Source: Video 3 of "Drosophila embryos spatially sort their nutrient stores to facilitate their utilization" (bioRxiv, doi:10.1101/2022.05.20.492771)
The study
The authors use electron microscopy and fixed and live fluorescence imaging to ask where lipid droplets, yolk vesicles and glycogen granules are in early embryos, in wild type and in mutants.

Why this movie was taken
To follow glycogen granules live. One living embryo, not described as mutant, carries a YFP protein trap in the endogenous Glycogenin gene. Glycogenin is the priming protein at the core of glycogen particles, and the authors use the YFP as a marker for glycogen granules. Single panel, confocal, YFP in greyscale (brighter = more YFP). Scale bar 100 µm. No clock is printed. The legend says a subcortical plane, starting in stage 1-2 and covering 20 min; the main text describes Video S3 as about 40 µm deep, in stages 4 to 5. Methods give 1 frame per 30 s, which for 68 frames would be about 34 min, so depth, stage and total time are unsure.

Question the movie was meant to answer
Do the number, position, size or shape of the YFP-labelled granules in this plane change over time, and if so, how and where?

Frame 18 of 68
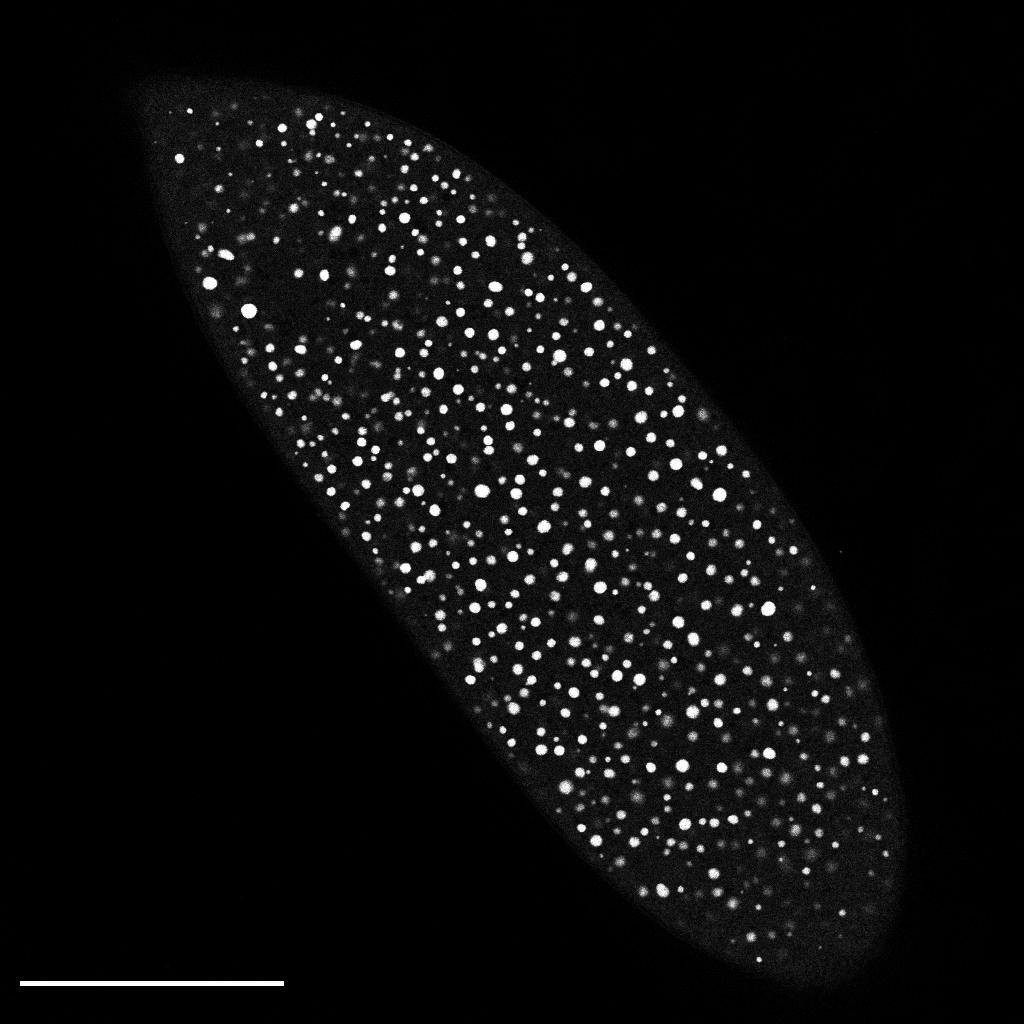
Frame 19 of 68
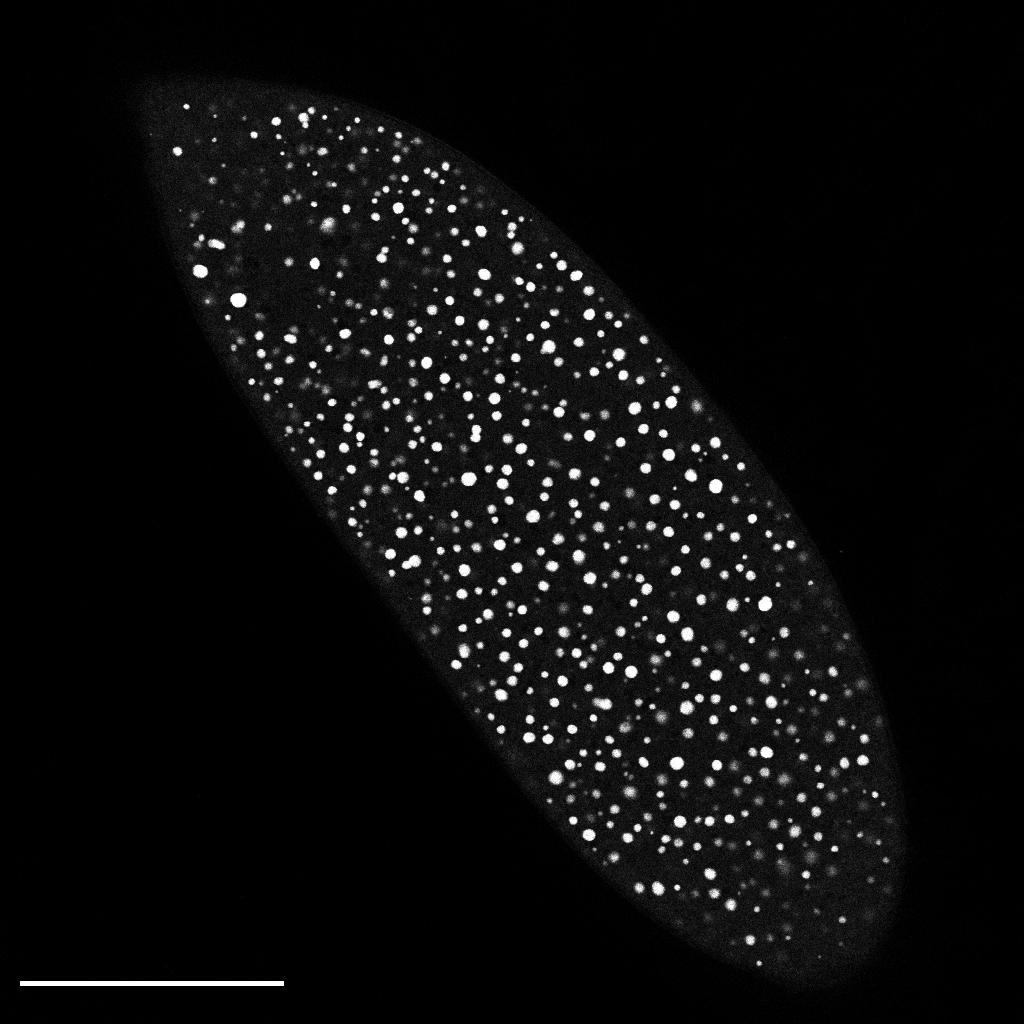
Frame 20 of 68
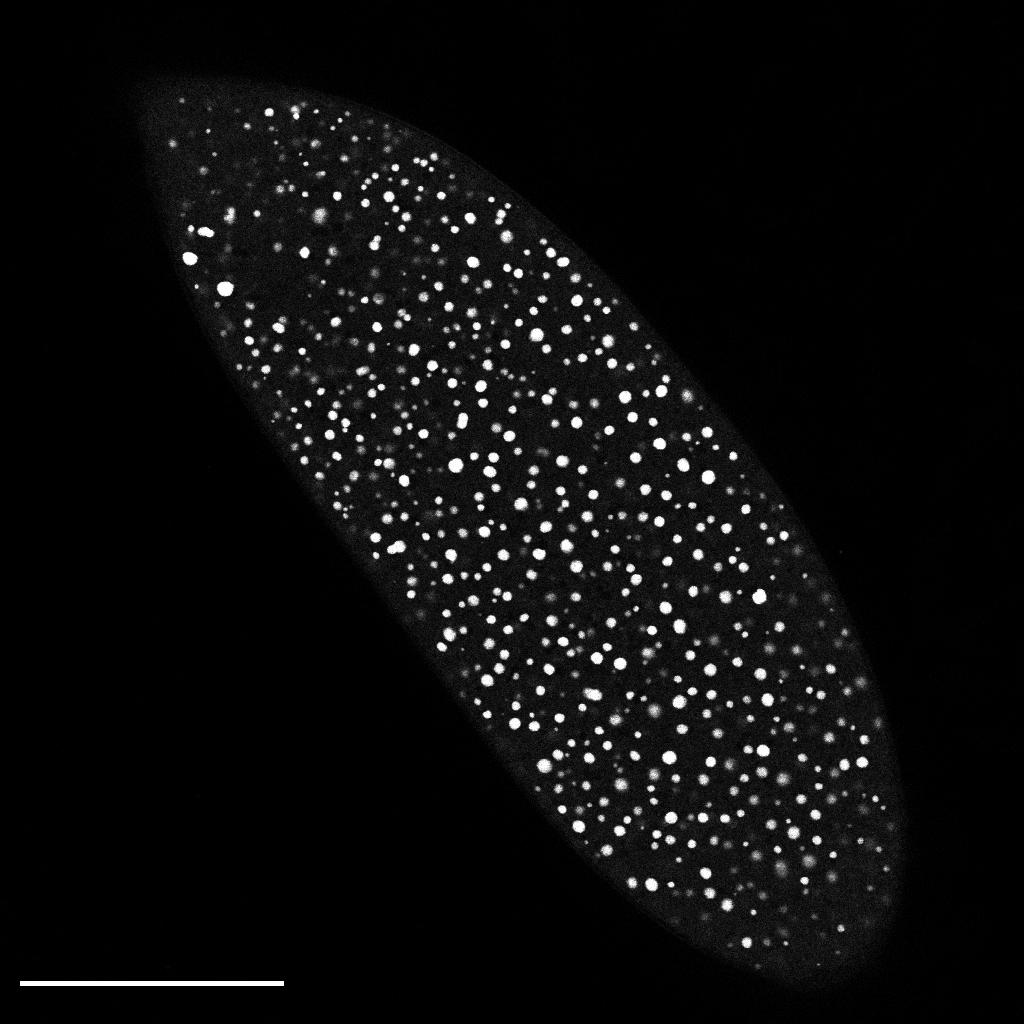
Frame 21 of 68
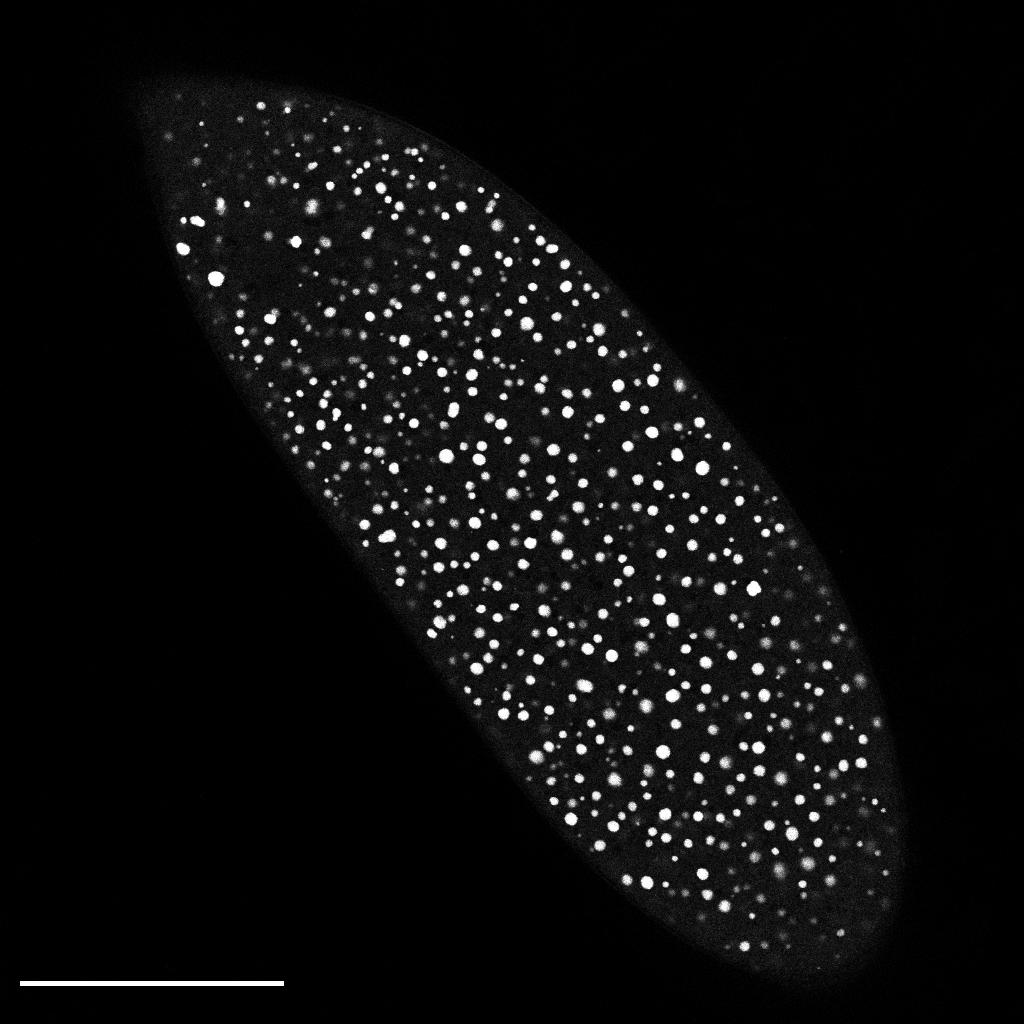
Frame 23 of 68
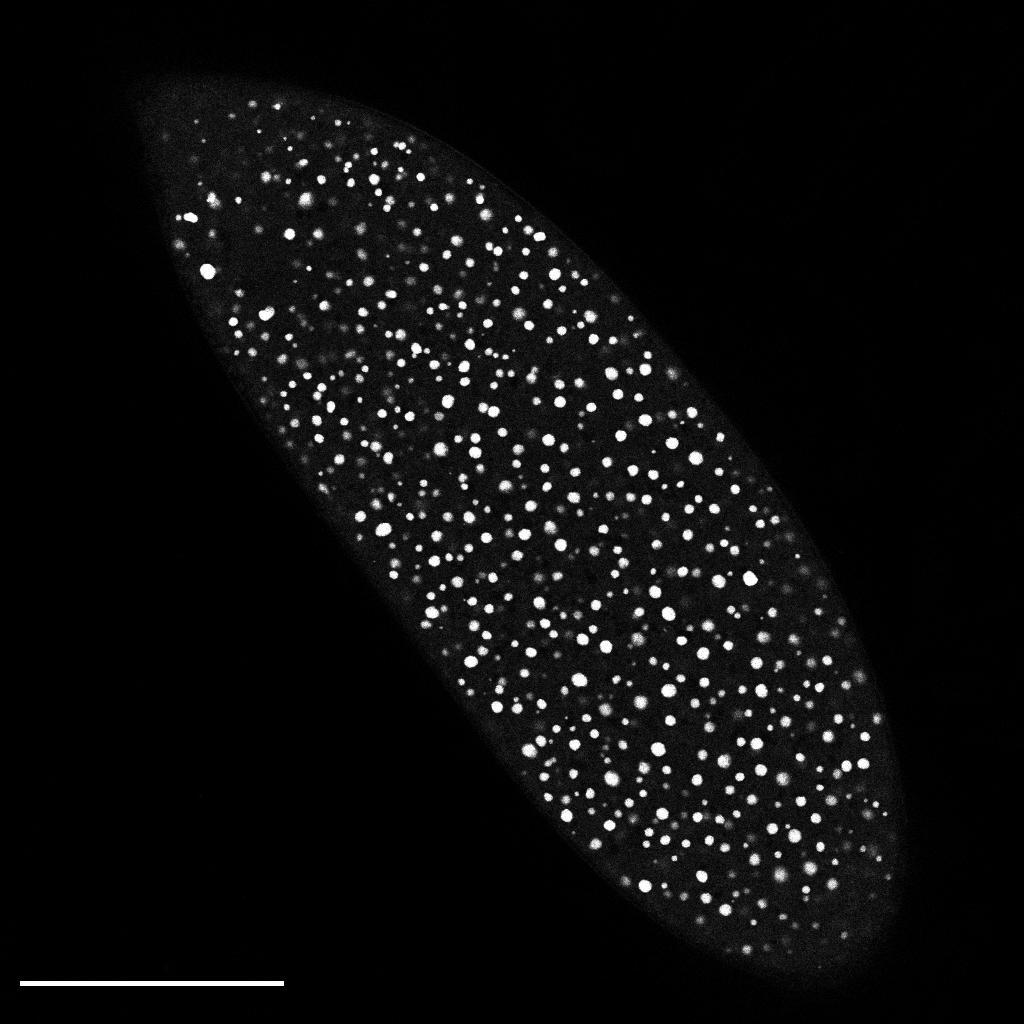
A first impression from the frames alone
Two glycogen granules meet and become one larger round body, as if glycogen were stored in fusible droplets. Seen: two separate granules of about 3.7 µm meet at a neck (frame 19), look like one elongated body (20), lose the notch (21) and become nearly round at about 4.9 µm (23-24). Two merging spheres of that size should give about 4.7 µm, whereas one hiding behind the other would leave 3.7 µm. Established: glycogen particles are tens of nanometres wide, so each granule packs in very many. Inference: the granules behave like viscous condensates whose number and size can change by coalescence without sugar being used. The contact begins during the fast surge, so flow may drive the encounters. YFP shows Glycogenin, not glycogen itself, and a single plane cannot exclude stacking in depth.

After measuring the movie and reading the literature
Glycogen granules merge and round up like droplets
In one optical plane of one living fly embryo, 30 of 87 tracked contacts between glycogen granules ended as a single larger, rounder body (none of 34 did when the movie was run backwards), so some granules merge in a droplet-like way, although mixing of their contents was not tested.

What this movie cannot test comes first: one optical plane of one embryo shows neither depth nor mixing of contents, and the expected dependence of rounding time on size was not significant (p=0.14). No other movie of the paper could show the event.

Fly eggs store sugar as glycogen granules several micrometres wide. The first reader saw two join into one round body and proposed fusible droplets. The event is there. In the stated region a pair at (604,704) necks at frame 18 and is one oblong body by frame 22, but it stayed slightly elongated until about frame 38, not round by frame 24. A second pair in the same frames, at (488,445), fits the quoted sizes better and falls from aspect ratio 2.13 to 1.05 in seven frames.

One pair could be two granules sliding over each other, so I searched the whole movie and repeated the search on the reversed movie, where passing overlaps should look alike. Forward, 30 of 87 contacts ended as one rounder, larger body; reversed, 0 of 34 did (29 of 48 v 0 of 7 and 38 of 147 v 1 of 60 at other thresholds). Forty-four forward contacts separated or lost a partner, partly threshold flicker, 8 lost area and 3 stayed elongated. Of 14 events viewed, 11 show a clear neck and merging. Merged bodies have a median 1.58 times the larger partner's area, where a hidden partner predicts 1.0 and summed volumes 1.34. Conservation is loose: 20 of 30 lie within 0.8-1.35 of expectation, and the range is 0.28-2.07.

Rounding takes about three frames at a radius near 2 µm, 55-95 s depending on the uncertain clock. It is similar in quiet early frames and in frames 16-30, which include the surge, and merging is equally frequent in fast and slow frames, so flow-driven encounter is not supported. Late contacts gave mixed outcomes and granules became less round by the end, which a simple liquid does not predict. Merging is well supported; liquid flow driven by surface tension is the best inference.

The source paper already says that membrane-less granules fuse, from fixed embryos and 15-minute frames at stages 4-5, with less spherical products. Purified glycogen droplets fuse within minutes in vitro (PMC12706056). What remains new is early pairwise merging with re-rounding in a living embryo, and its time scale. Fast z-stacks with half-bleaching of a merged body would test the rest.

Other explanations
1. Passing or stacking in depth (about 5% as the general cause, higher for any single pair). For: single plane; 44 of 87 contacts end with separation or one leaving; 1 of 14 gallery events may be this. Against: 0 of 34 in reverse, and area remains above the larger partner's. A consistent one-way sinking of one partner would break time symmetry and is excluded only by the area result.
2. Sticking doublets turning end-on (about 3%). For: pair 1 rotates. Against: would give about the larger partner's area and occur in reverse.
3. Partner rising through focus (affects sizes, not the neck). For: median area 14-21% above prediction, 6 of 30 at or above 1.4x; pair 1's partner was blurred.
4. Soft gel or aggregate reshaped by cytoskeleton or flow rather than surface tension (about 20%). For: no significant size scaling, stalled shape in pair 1, late misshapen bodies. Against: the same decay in quiet frames 1-15 as in frames 16-30.
5. Membrane-vesicle fusion (about 2%). Against: EM reported and shown without a membrane.

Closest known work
Nearest opened: the source preprint 10.1101/2022.05.20.492771. Same granules, fusion named; it describes later stages, toward less spherical bodies, without kinetics.
PMC12706056 (E. coli glycogen, opened): purified glycogen droplets fuse on the minute scale in vitro and collapse to non-fusing aggregates at high crowder; fusion inside bacteria could not be examined. It cites Liu et al 2021a for liquid-liquid phase separation of glycogen in liver cells (not opened).
PMC6879204 (human nucleoli, opened): neck and rounding in a membrane-less body, over hours; other material.
PMC10449164 (opened): same field, Jabba and glycogen granules; passages found have no coalescence kinetics.
PMC7946874 (Ciona nucleoli): abstract only.
Left as new: early in vivo pairwise merging with re-rounding, counted against time reversal, with a relaxation time.

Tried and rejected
Flow-driven encounter: no rate difference (0.58 v 0.575 per frame); the highest rate, 1.5/frame, is in four frames after the surge. Capillary size scaling: not significant (p=0.14). Late slowing: 6 usable late contacts, mixed outcomes. Fall in granule number (489 to 240 at threshold 110) as a measure of fusion: rejected, because summed area and volume proxies also fall, so sinking or dimming contributes. Granule near (759,596), frames 20-22: only a lobed outline, no partner seen to join. Volume conservation for pair 1: not testable.

